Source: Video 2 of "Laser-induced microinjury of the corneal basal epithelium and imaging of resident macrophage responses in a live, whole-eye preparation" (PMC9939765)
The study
The authors image the cornea of freshly enucleated, whole mouse eyes by laser scanning confocal microscopy, use high laser power with a lipophilic membrane dye to damage a small patch of basal epithelium, and film resident immune cells of the corneal stroma with and without such damage.

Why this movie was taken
It is part of the baseline description, in a cornea that was not damaged. The opening title card says it shows a single Cx3cr1:GFP+ resident corneal stromal macrophage ex vivo. The eye is from a Cx3cr1 +/GFP mouse, in which Cx3cr1-expressing immune cells carry GFP. It is one greyscale panel; the bright signal is presumably GFP, though the channel is not labelled. Live imaging was done at room temperature with a 60x water-dipping lens at low laser power; whether these frames are projections is not stated. The green clock reads 00:08:53 at the end, apparently hours:minutes:seconds. Scale bar 20 µm.

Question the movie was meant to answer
How do the position and shape of a resident stromal macrophage behave over several minutes in an undamaged cornea?

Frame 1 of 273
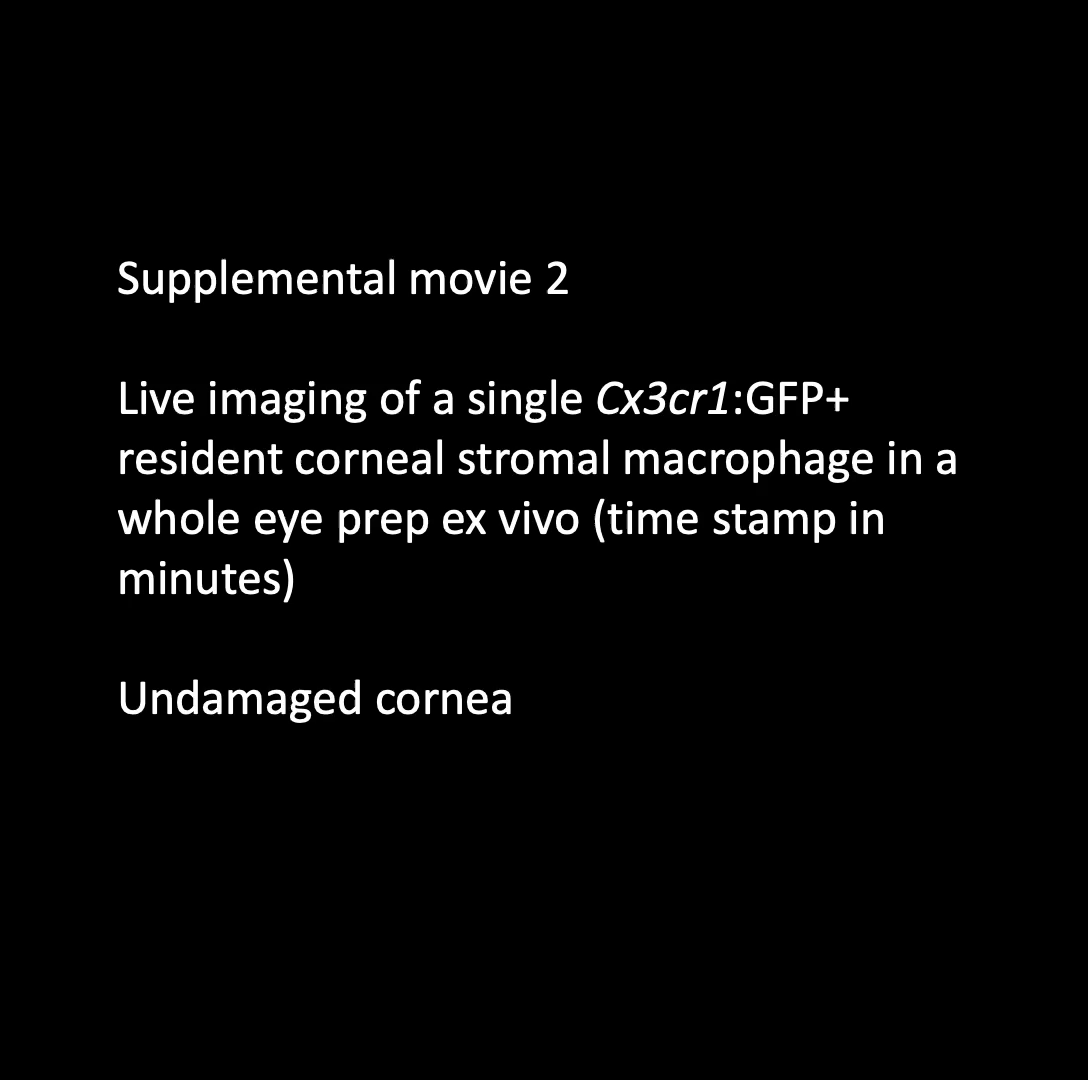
The system is a resident macrophage in the stroma of an undamaged mouse cornea, a transparent, avascular sheet of collagen lamellae populated by keratocytes, crossed by sensory nerves and covered by epithelium. From other work, macrophages settle in this matrix in the absence of injury, clear debris and microbes, and associate with nerves. CX3CR1 is the receptor for fractalkine (CX3CL1); in a Cx3cr1 +/GFP eye one allele drives GFP instead, so receptor expression continues from the other. The GFP fills the cytoplasm and should outline body and processes, but it reports cell identity and shape, not activation.

Tissue macrophages elsewhere often hold their soma in place while actin-driven protrusions extend and retract, sampling their surroundings. The movie asks whether this cell does the same over about nine minutes, or migrates or stays still, giving a baseline for judging responses to epithelial injury. The eye is enucleated, without blood flow and at room temperature, which probably slows motility, and enucleation itself may be a mild stimulus.

So far there is only the title card, naming a single Cx3cr1:GFP+ stromal macrophage in undamaged cornea. No cell is visible, so its starting shape and activity remain unknown.

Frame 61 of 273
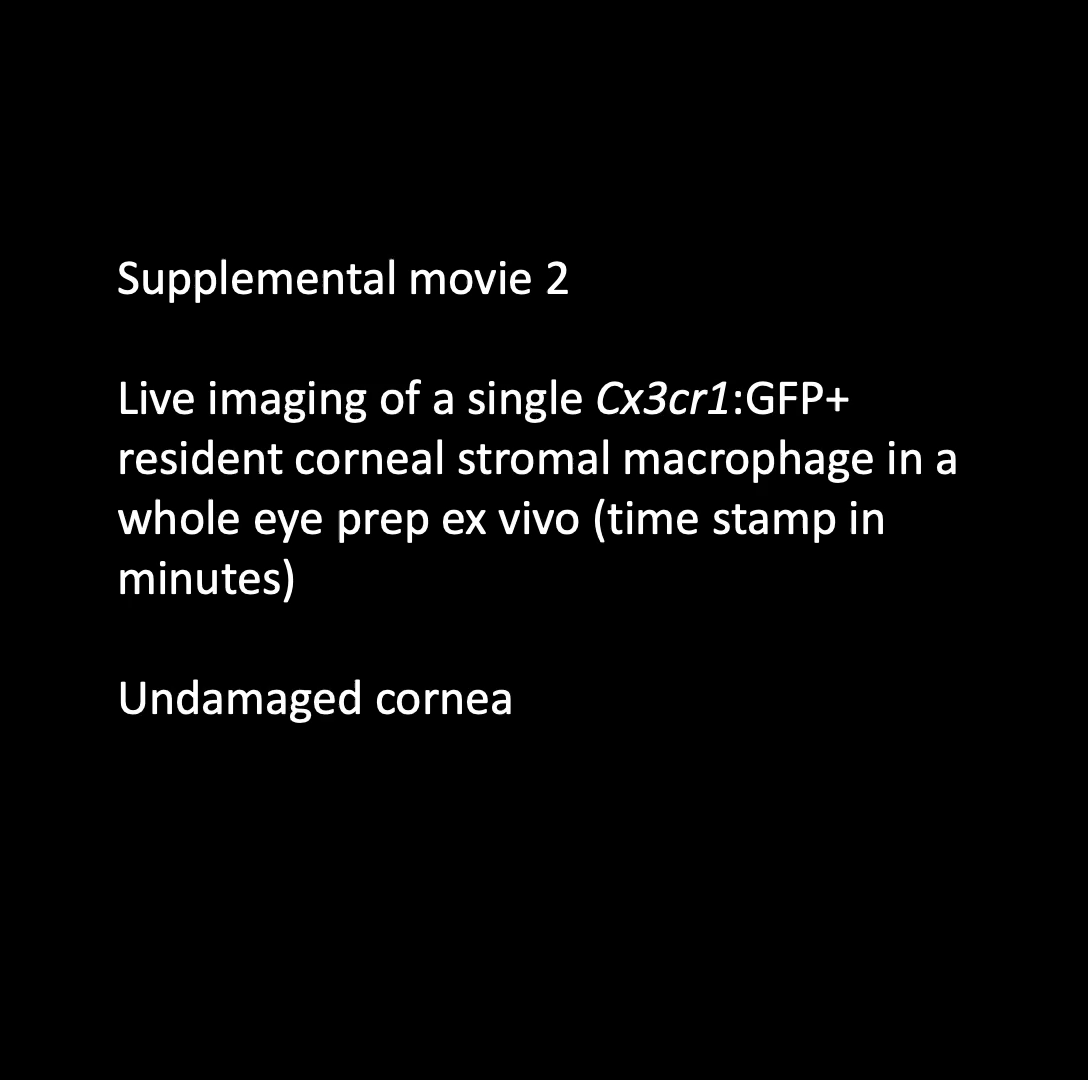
The macrophage has still not been shown: the title card persists unchanged, so these 60 frames record no biological time and say nothing about whether the cell is still, sampling or migrating. The absence of change here should not be read as a quiescent cell.

The card's statement that the cornea is undamaged does set how later movement should be interpreted. Any extension or retraction of processes would have to arise without a deliberate epithelial wound, either from the cell's own actin turnover or from cues already in the stroma, though stress from enucleation could contribute. The cell's first visible outline will have to serve as the reference for both soma position and process length.

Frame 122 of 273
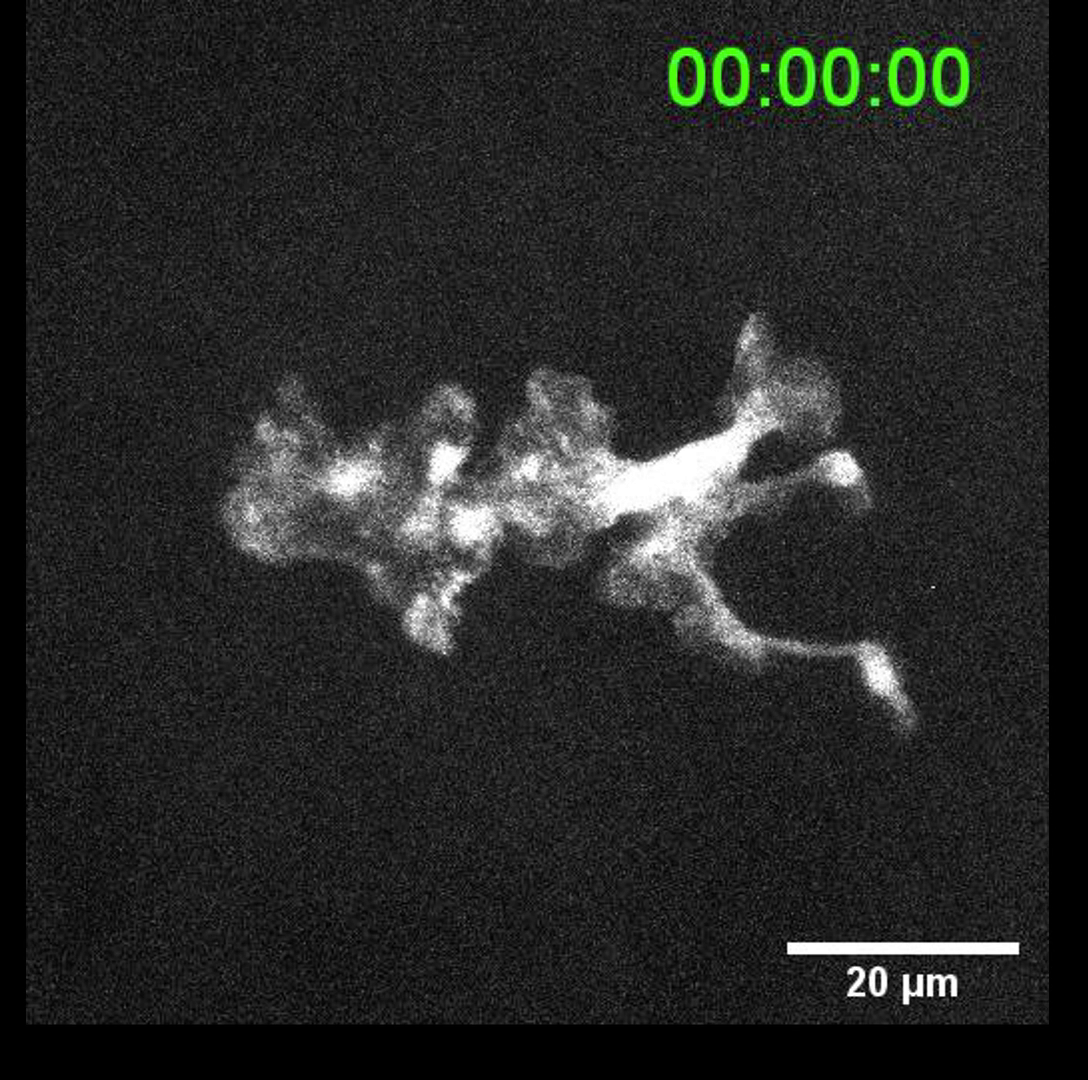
The macrophage now appears at the clock's zero, already spread through the stroma over about 60 µm, so it begins with a large surface in contact with the matrix rather than as a rounded cell. Cytoplasmic GFP is brightest in a compact, elongated region that is probably the soma, where the cell is thickest. On one side the cell flattens into dim, ruffle-edged sheets, probably thin lamellae squeezed between collagen layers, with brighter patches where cytoplasm is probably thicker. On the other side it branches into narrower processes, the longest thinning to a fine neck before a swollen tip.

Such thin sheets and branches are typically built by actin and would let a cell probe much tissue without moving its soma. The two ends differ, but one time point cannot show a front and rear, or which protrusions are growing. This outline is the reference for soma position and process length.

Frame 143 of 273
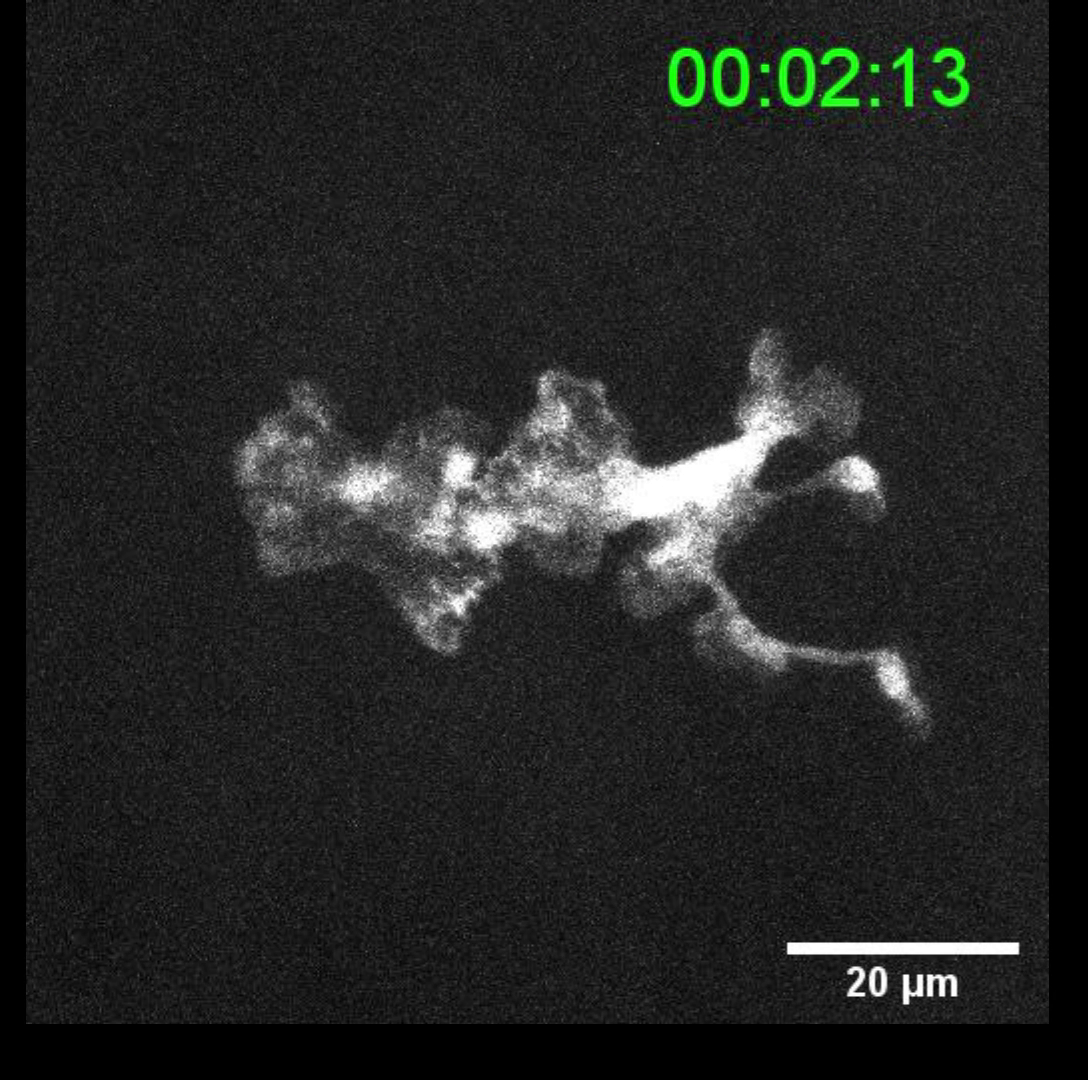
The macrophage is remodelling its thin edges while its body and main branches keep their arrangement, the first sign here of sampling without migration. Over 2 min 13 s the soma, cytoplasmic clumps and swollen process tips all shift together by only about 1.5 µm, with their spacing unchanged, which fits drift of the eye better than crawling.

Against that frame, the sheets change shape within about a minute. A narrow lobe on the sheet-bearing side spreads into a broad, dim veil, and a neighbouring lobe narrows and then fills out into a triangle. Beside the long process, a small veil swells outward by the first minute and has largely withdrawn by the second, while a veil at the base of the shorter process collapses within the first minute and leaves a thin neck. This local behaviour suggests actin-driven ruffling, with extension and retraction balanced across the cell, though slight focus changes could contribute to the dimmest edges.

The long process keeps its neck and swollen tip, perhaps because it is anchored to matrix or stabilised by microtubules.

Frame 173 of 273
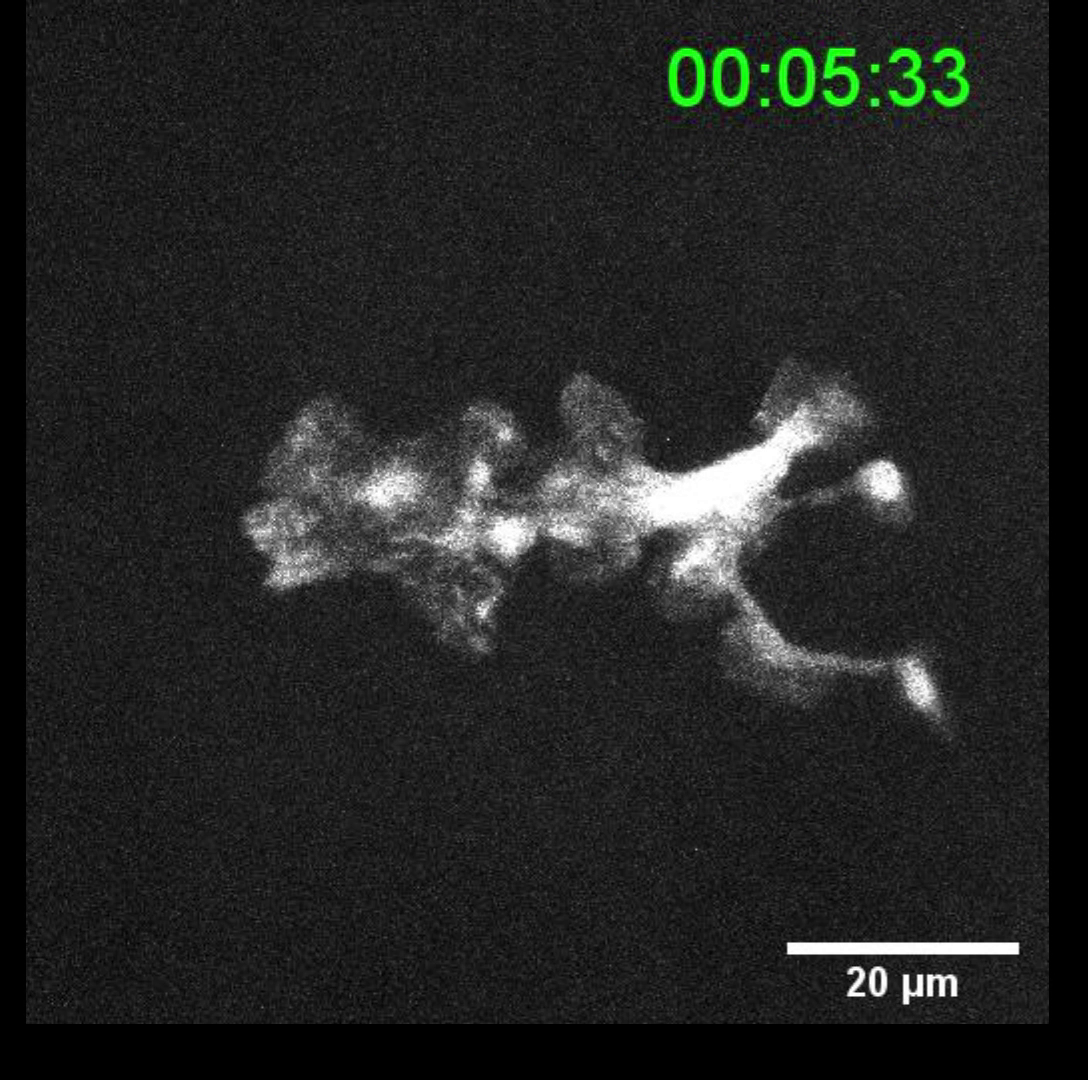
The macrophage keeps sampling without migrating, and one lobe now goes through a full cycle of retraction and re-extension. The broad, two-horned lobe beside the soma narrows by 3:19, is reduced at 4:26 to a low margin with a faint spike, and by 5:33 has regrown from the same base, over the spike, as a smooth, dim veil reaching roughly 8 µm. Regrowth within about a minute, even at room temperature, suggests new branched actin pushing out a site that remains competent to protrude. Out-of-plane folding could contribute, but neighbouring structures stay visible throughout, so a general focus change is unlikely.

Other edges change independently: a finger at the end of the soma gives way to a fan, and a veil spreads again along the long process. The outer edge of the far sheet advances by about 1 µm and brightens, so cytoplasm is probably gathering or the sheet thickening there. Soma, cytoplasmic clumps and both swollen tips shift together by about 2 µm, so tissue drift still explains the displacement better than crawling. The slender processes persist, which supports a stable scaffold, perhaps anchored, carrying short-lived probing sheets.

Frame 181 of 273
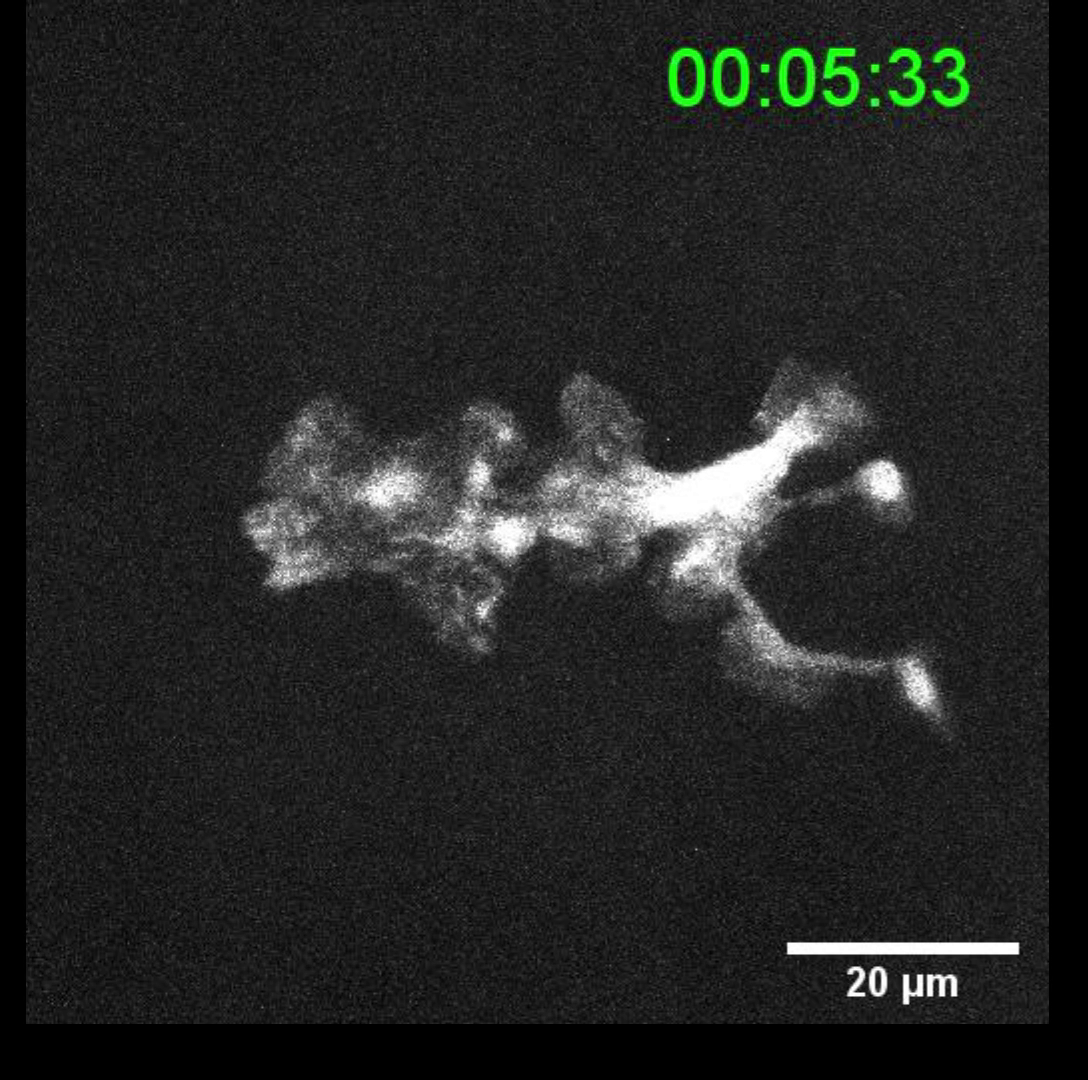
The macrophage shows no change because the clock stays at 5:33 and this is the same recorded time point held on screen. The pause carries no biological time, so it does not mean the regrown lobe or any other sheet has stabilised.

The cell is recorded only about every 67 seconds, which limits how its sampling can be read. The lobe that was almost gone at 4:26 reached roughly 8 µm by 5:33, so its edge must have advanced at several micrometres per minute on average, within the range known for actin-driven lamellipodia in other cells. It could have grown faster and then paused, or extended and withdrawn more than once between time points. The probing seen so far is therefore probably a minimum estimate of the cell's edge activity, while the lasting position of the soma and slender processes is better established.

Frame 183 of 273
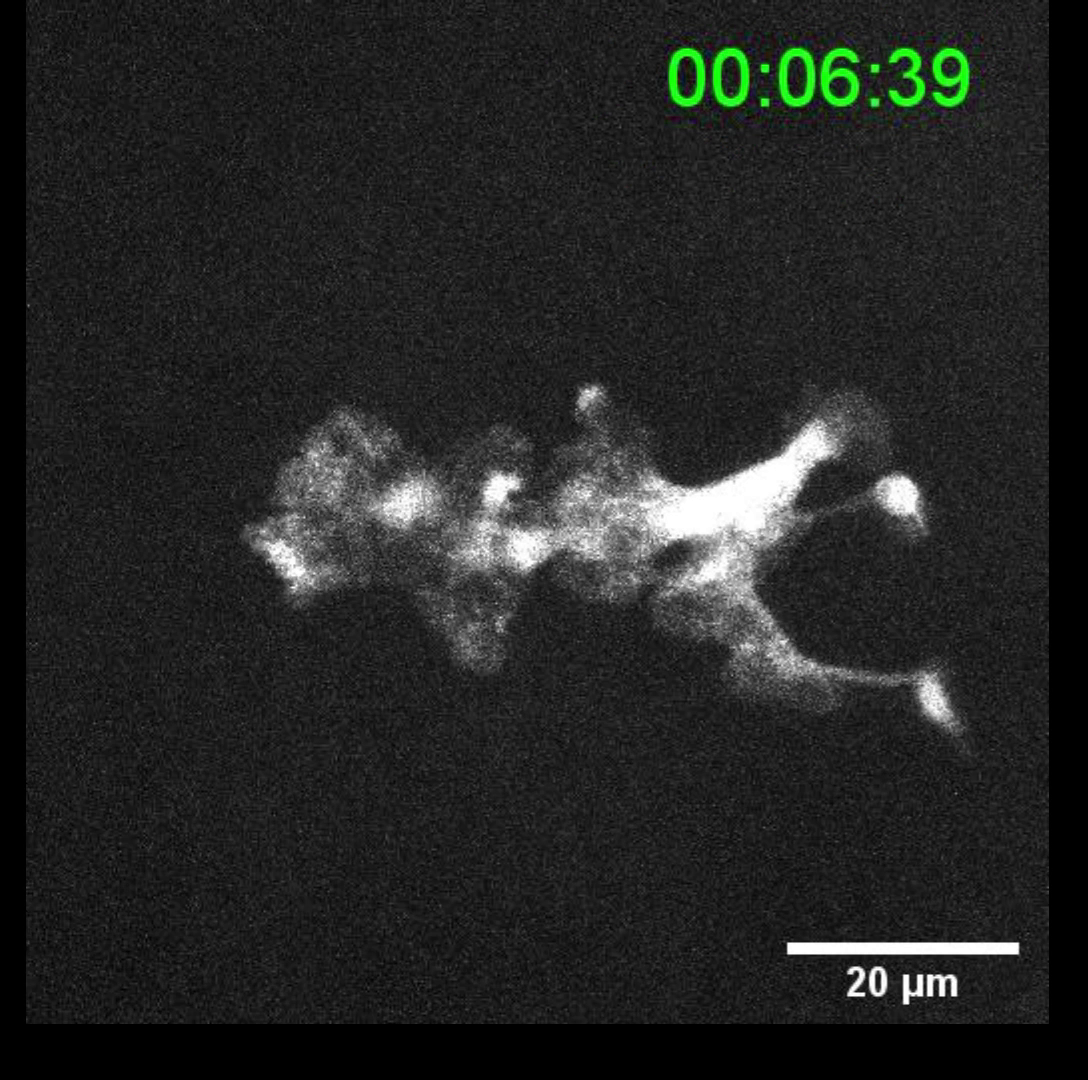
The macrophage withdraws some sheets while spreading others, so the lobe that had just regrown proves short-lived. In 66 seconds the lobe loses most of its outer flanks but keeps a thin stalk with a bright knob. The knob sits where one horn of this lobe stood before, measured from the soma, so its tip may be holding onto matrix while the surrounding actin sheet retracts, or the membrane may be folding and gathering cytoplasm there. GFP fills the cytoplasm, so the knob probably marks local thickness, not ingested material.

The far sheet behaves differently. Its outer tip pushes out by a further 1 µm or so relative to the soma and brightens into a compact patch, the first edge to advance over two intervals in a row. The fan at the end of the soma shrinks and dims, whereas the veils beside the base of the long process expand until they nearly join. These opposite changes argue against focus alone and suggest that each edge is regulated locally.

Soma, clumps and both swollen tips again shift together by nearly 2 µm, so drift remains the likelier explanation, and the slender necks persist.

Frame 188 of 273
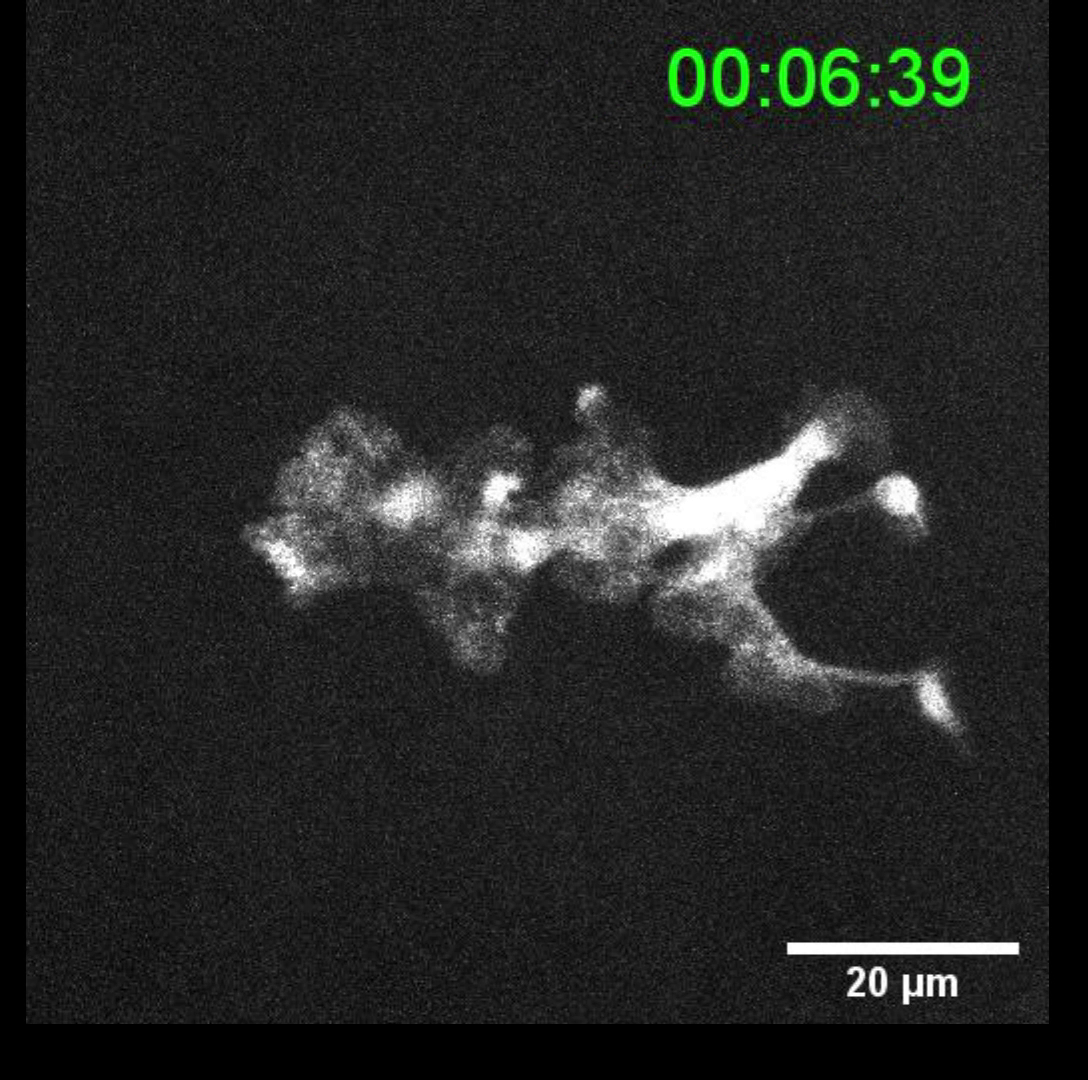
The macrophage shows no change because the clock stays at 6:39 and the same recorded time point is held on screen. The stalk and knob left by the retracting lobe have therefore not been shown to persist, and the newly spread veils beside the long process have not been shown to stabilise.

The knob's fate can help separate the two explanations offered for it. If its tip is attached to matrix, it should keep its place relative to the soma while the sheet behind it thins or spreads again from it. If it is only gathered membrane and cytoplasm, it should be drawn back toward the cell body within the next time point or two. With GFP filling the cytoplasm and no adhesion marker, this would still be indirect evidence.

